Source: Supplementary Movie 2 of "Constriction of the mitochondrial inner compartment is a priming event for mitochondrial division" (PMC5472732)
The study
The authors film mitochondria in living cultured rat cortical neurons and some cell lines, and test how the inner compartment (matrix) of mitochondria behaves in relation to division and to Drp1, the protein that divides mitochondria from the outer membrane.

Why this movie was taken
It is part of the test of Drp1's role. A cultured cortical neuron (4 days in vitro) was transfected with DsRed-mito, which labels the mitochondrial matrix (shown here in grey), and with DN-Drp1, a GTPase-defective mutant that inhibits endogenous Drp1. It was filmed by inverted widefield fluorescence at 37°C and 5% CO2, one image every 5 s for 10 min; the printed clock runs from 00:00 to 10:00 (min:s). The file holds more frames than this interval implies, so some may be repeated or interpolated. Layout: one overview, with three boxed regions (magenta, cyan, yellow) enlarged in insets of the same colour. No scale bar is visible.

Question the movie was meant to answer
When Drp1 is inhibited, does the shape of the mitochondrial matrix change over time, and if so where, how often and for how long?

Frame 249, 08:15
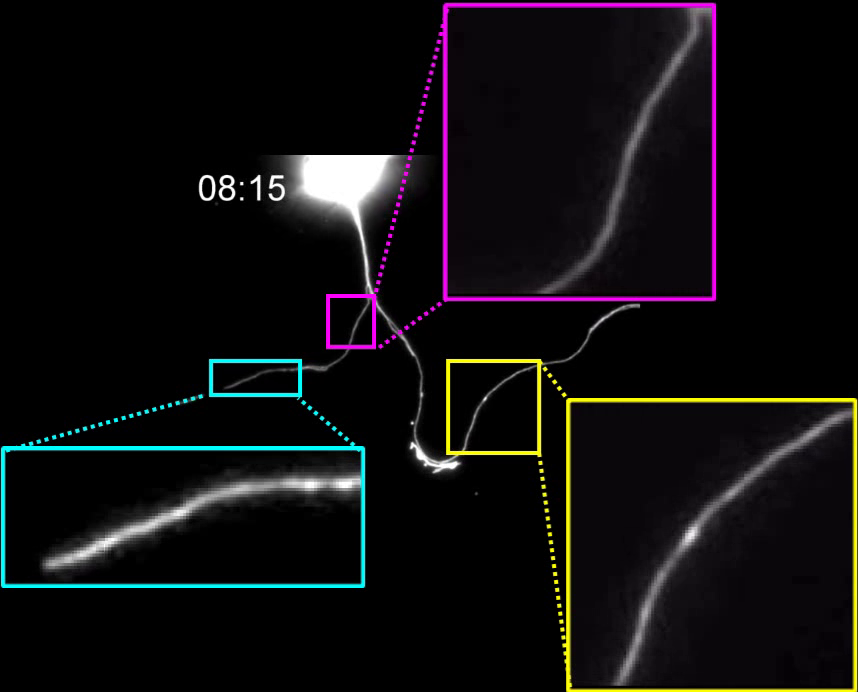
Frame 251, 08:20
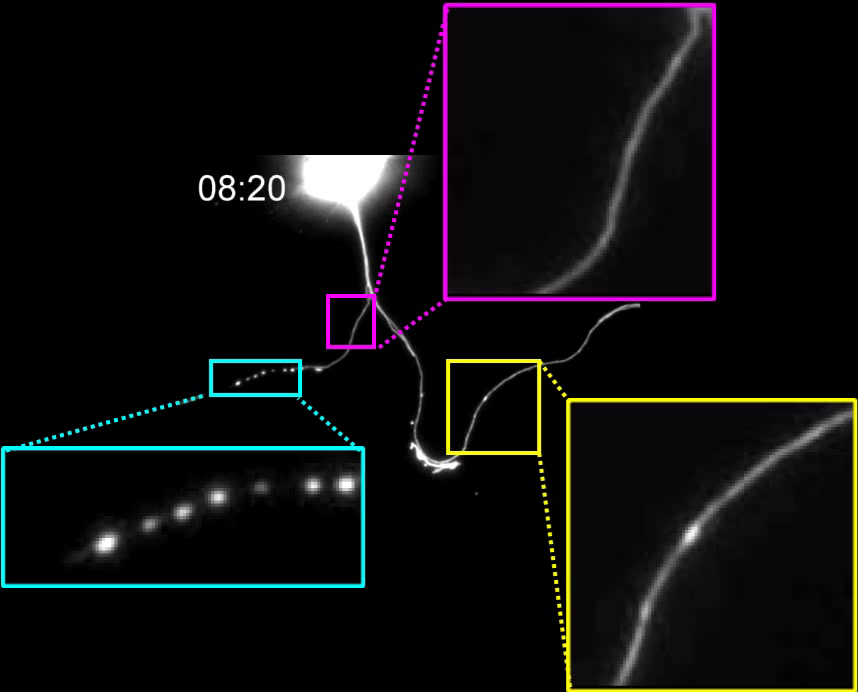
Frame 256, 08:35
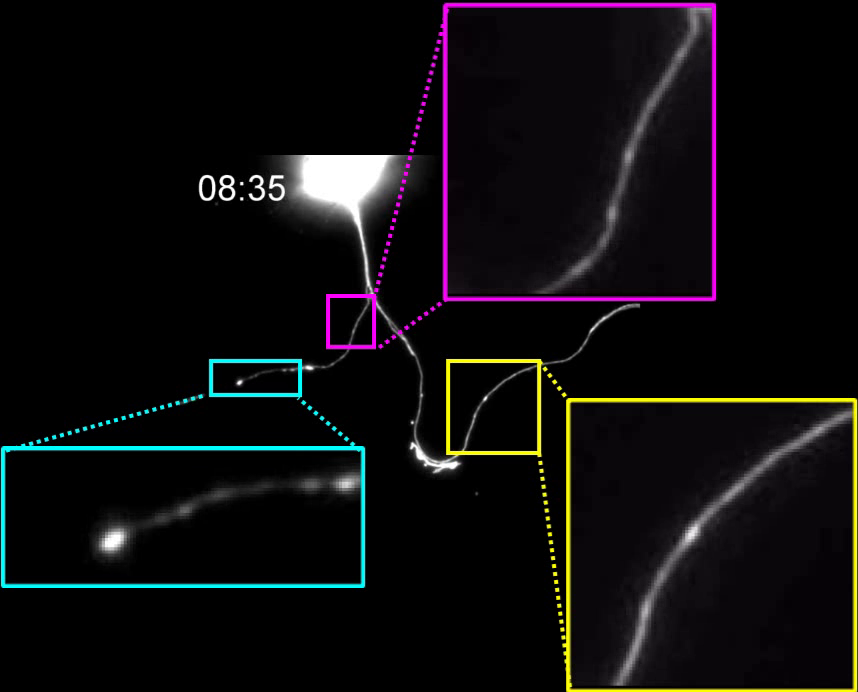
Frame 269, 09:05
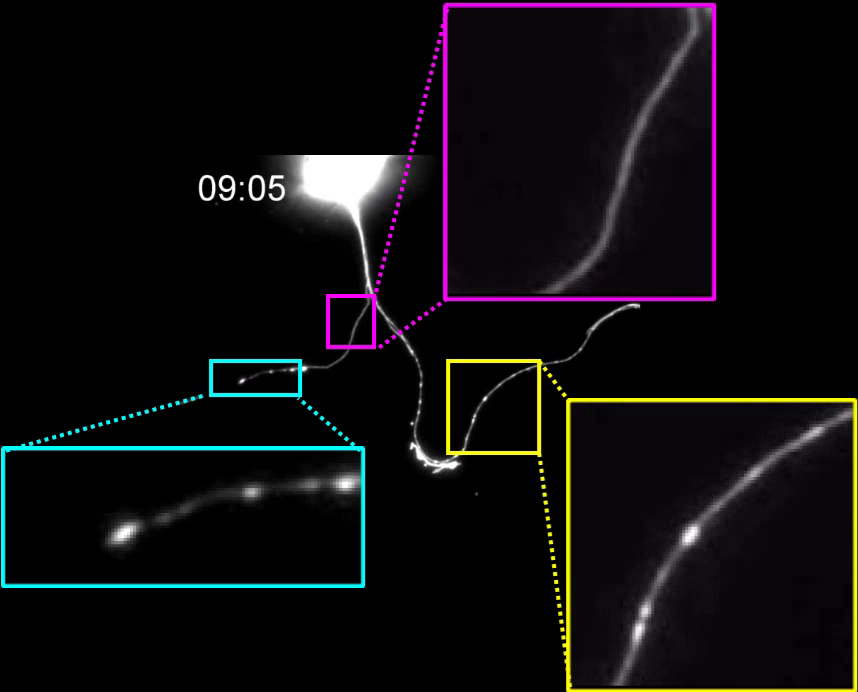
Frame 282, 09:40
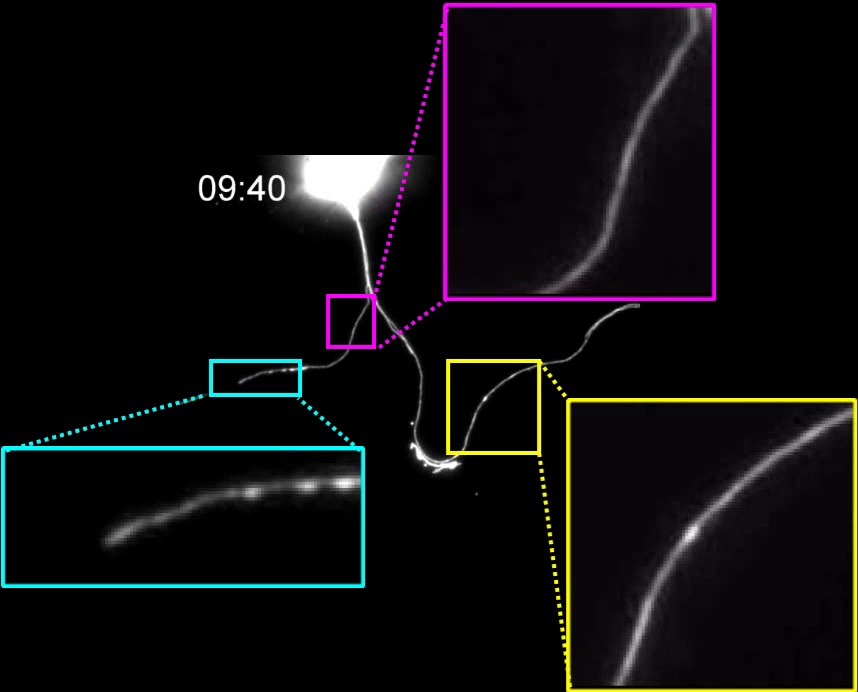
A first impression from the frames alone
Matrix recovers its tubular shape but not its length: possible retraction inside an outer membrane that stays extended. Frames: at 08:20 matrix leaves the terminal stretch, with only a faint tail reaching toward the old tip; the tail is gone by 08:35. The free-end bead later reopens into a tapered thread, yet the tip stays near the bead's position to 10:00, about a third short overall. Earlier bouts in the other branches reversed in place. Inference: either the whole mitochondrion shortened, or the matrix withdrew and left an outer-membrane tube without matrix. The faint tail could be such a remnant. The inner and outer compartments would then differ in extent, not only in local width. Matrix label alone cannot show this.

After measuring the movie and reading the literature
Beaded mitochondrion shortens from both ends, stays short
In a neuron whose mitochondrial division protein is blocked, the labelled interior of one long thin mitochondrion (one of three seen beading in this movie) forms beads within about five seconds, pulls in at both ends and reopens as a tube about a third shorter, and it has not re-extended when filming stops 100 seconds later.

What cannot be answered comes first: with only a matrix label, and both ends out of frame in the two-colour movie, it is untested whether the outer membrane stayed behind. What triggered the bout is untested too.

The shortening itself is real, in one of the three mitochondria that bead in this movie, once. In the overview, which unlike the inset is free of the rescaling flare, the free tip of the cyan mitochondrion jumps inward by about 10 pixels within one 5-s interval as beads form at 08:20, then creeps a further 6 pixels by 10:00. The other end lies just outside the cyan box, alongside the tip of the magenta-branch mitochondrion. It retracts as well, by 21 pixels, mostly during the following minute. The two are separate organelles, because each beads while the other does not. Extent falls by about 35%, and more than half of the loss is at the end the first reader did not look at.

The matrix label seems to be packed, not lost. Total signal changed by only 3.5%, but neighbour overlap and a 10% rise in a control strand mean conservation is good only to about 10%; signal per unit length rose about 1.8 times, more than the 1.55 expected. In the magenta branch, terminal matrix also gathers into a bead but refills within about half a minute; the yellow tip barely moves. So two of three beading mitochondria recover their length. The cyan tip had also begun to retreat before beading, within its usual range.

The faint tail does not show an empty outer tube: it contains matrix dye and is gone by the next time point. The best evidence on the outer membrane is Supplementary Fig. S13, a single example: in a DN-Drp1 neuron given NS1619, both matrix ends converge during beading and Tom20-GFP shortens to nearly the same tips. That favours contraction of the whole mitochondrion. Against it, the drug case took minutes, and short Tom20-only threads beside a rounded fragment leave room for the other view.

The passages I read describe bouts as reversible and do not mention end retraction in this movie; several figures and supplementary pages were not viewed. The nearest known event is the axonal 'mitochondrial contraction', in which long mitochondria form pearls while shortening and then re-elongate (PMC4802380). Light-induced beading is a possible trigger (PMC11853634).

Judgement: a genuine two-ended contraction, a new case of a known kind, n = 1. An outer-membrane tag at a free end, imaged at 1 s or faster for several minutes after a bout, would settle the rest.

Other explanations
1. Matrix withdraws and leaves a persistent matrix-free outer-membrane tube (about 20% for the state at 10:00; about 45% for the first 5-20 s). For: very fast jump; even outer membrane over beaded matrix in Fig. 4 and the s4 movie; short Tom20-only threads in S13a. Against: the faint tail carries matrix dye, so it is a draining matrix thread rather than evidence of an empty tube; S13a's long fragment is nearly coextensive. Not directly tested.
2. Ordinary tip motility or pulling by the cytoskeleton (about 8% as whole cause). For: baseline excursions of about 9 px, and retreat that began before beading. Against: that retreat was within the usual range; both ends then move inward together with beading.
3. Terminal piece severed, bleached or lost (<5%). Against: signal conserved to about 10%, no detached piece seen.
4. Focus or display change (<3%). Overview gives the same result; neighbour strand stays in place.
5. Phototoxic trigger: possible and untested. PMC11853634 shows reversible light-induced pearling with red dyes when fission is restricted, in fibroblasts. This would explain the beading, not decide which membrane shortened.

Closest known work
Nearest: PMC4802380 (opened by keyword): spontaneous 'mitochondrial contractions' in intercostal axons and neuromuscular synapses, shortening and re-elongation with glutathione oxidation, pearl-on-string in long mitochondria, possibly irreversible under pathological stress. Same kind of event. Left as new here: Drp1-inhibited cultured cortical neuron, ends measured separately, and no re-extension within 100 s, in one mitochondrion.
PMC5472732 (source, opened): S13 shows two-ended shortening with beading in a DN-Drp1 neuron, outer membrane nearly coextensive; differs in being drug-induced, slower and not commented on.
PMC11853634 (opened by keyword): reversible phototoxic pearling when fission is restricted, membranes intact by electron tomography; no end retraction in passages read.
PMC4713473 (opened by keyword): Arabidopsis outer-membrane protrusions without matrix marker; shows such extensions can exist, not that beading makes them.
PMC13627768 (pearling review, opened by keyword): beads on a continuous contour; no end retraction in passages read.

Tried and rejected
Reading the inset flare at frames 249-250 as real matrix brightening: rejected, the overview does not brighten. Taking the faint tail as an empty outer-membrane remnant: rejected, it carries matrix dye and vanishes by the next time point. Loss or scission of the tip: not supported, signal roughly conserved. Testing the ends in s4: not possible, ends out of frame. Permanent shortening in the other two beading mitochondria: not found. The yellow-branch tip goes from about 616 to 613 px and back, and the later 'extension' to 640 px is another mitochondrion moving in from the crop edge; the magenta terminal bead stands at about 317 px at 01:20-01:30 and the tip refills by about frames 95-102, though overlap with the cyan strand blurs its exact position.

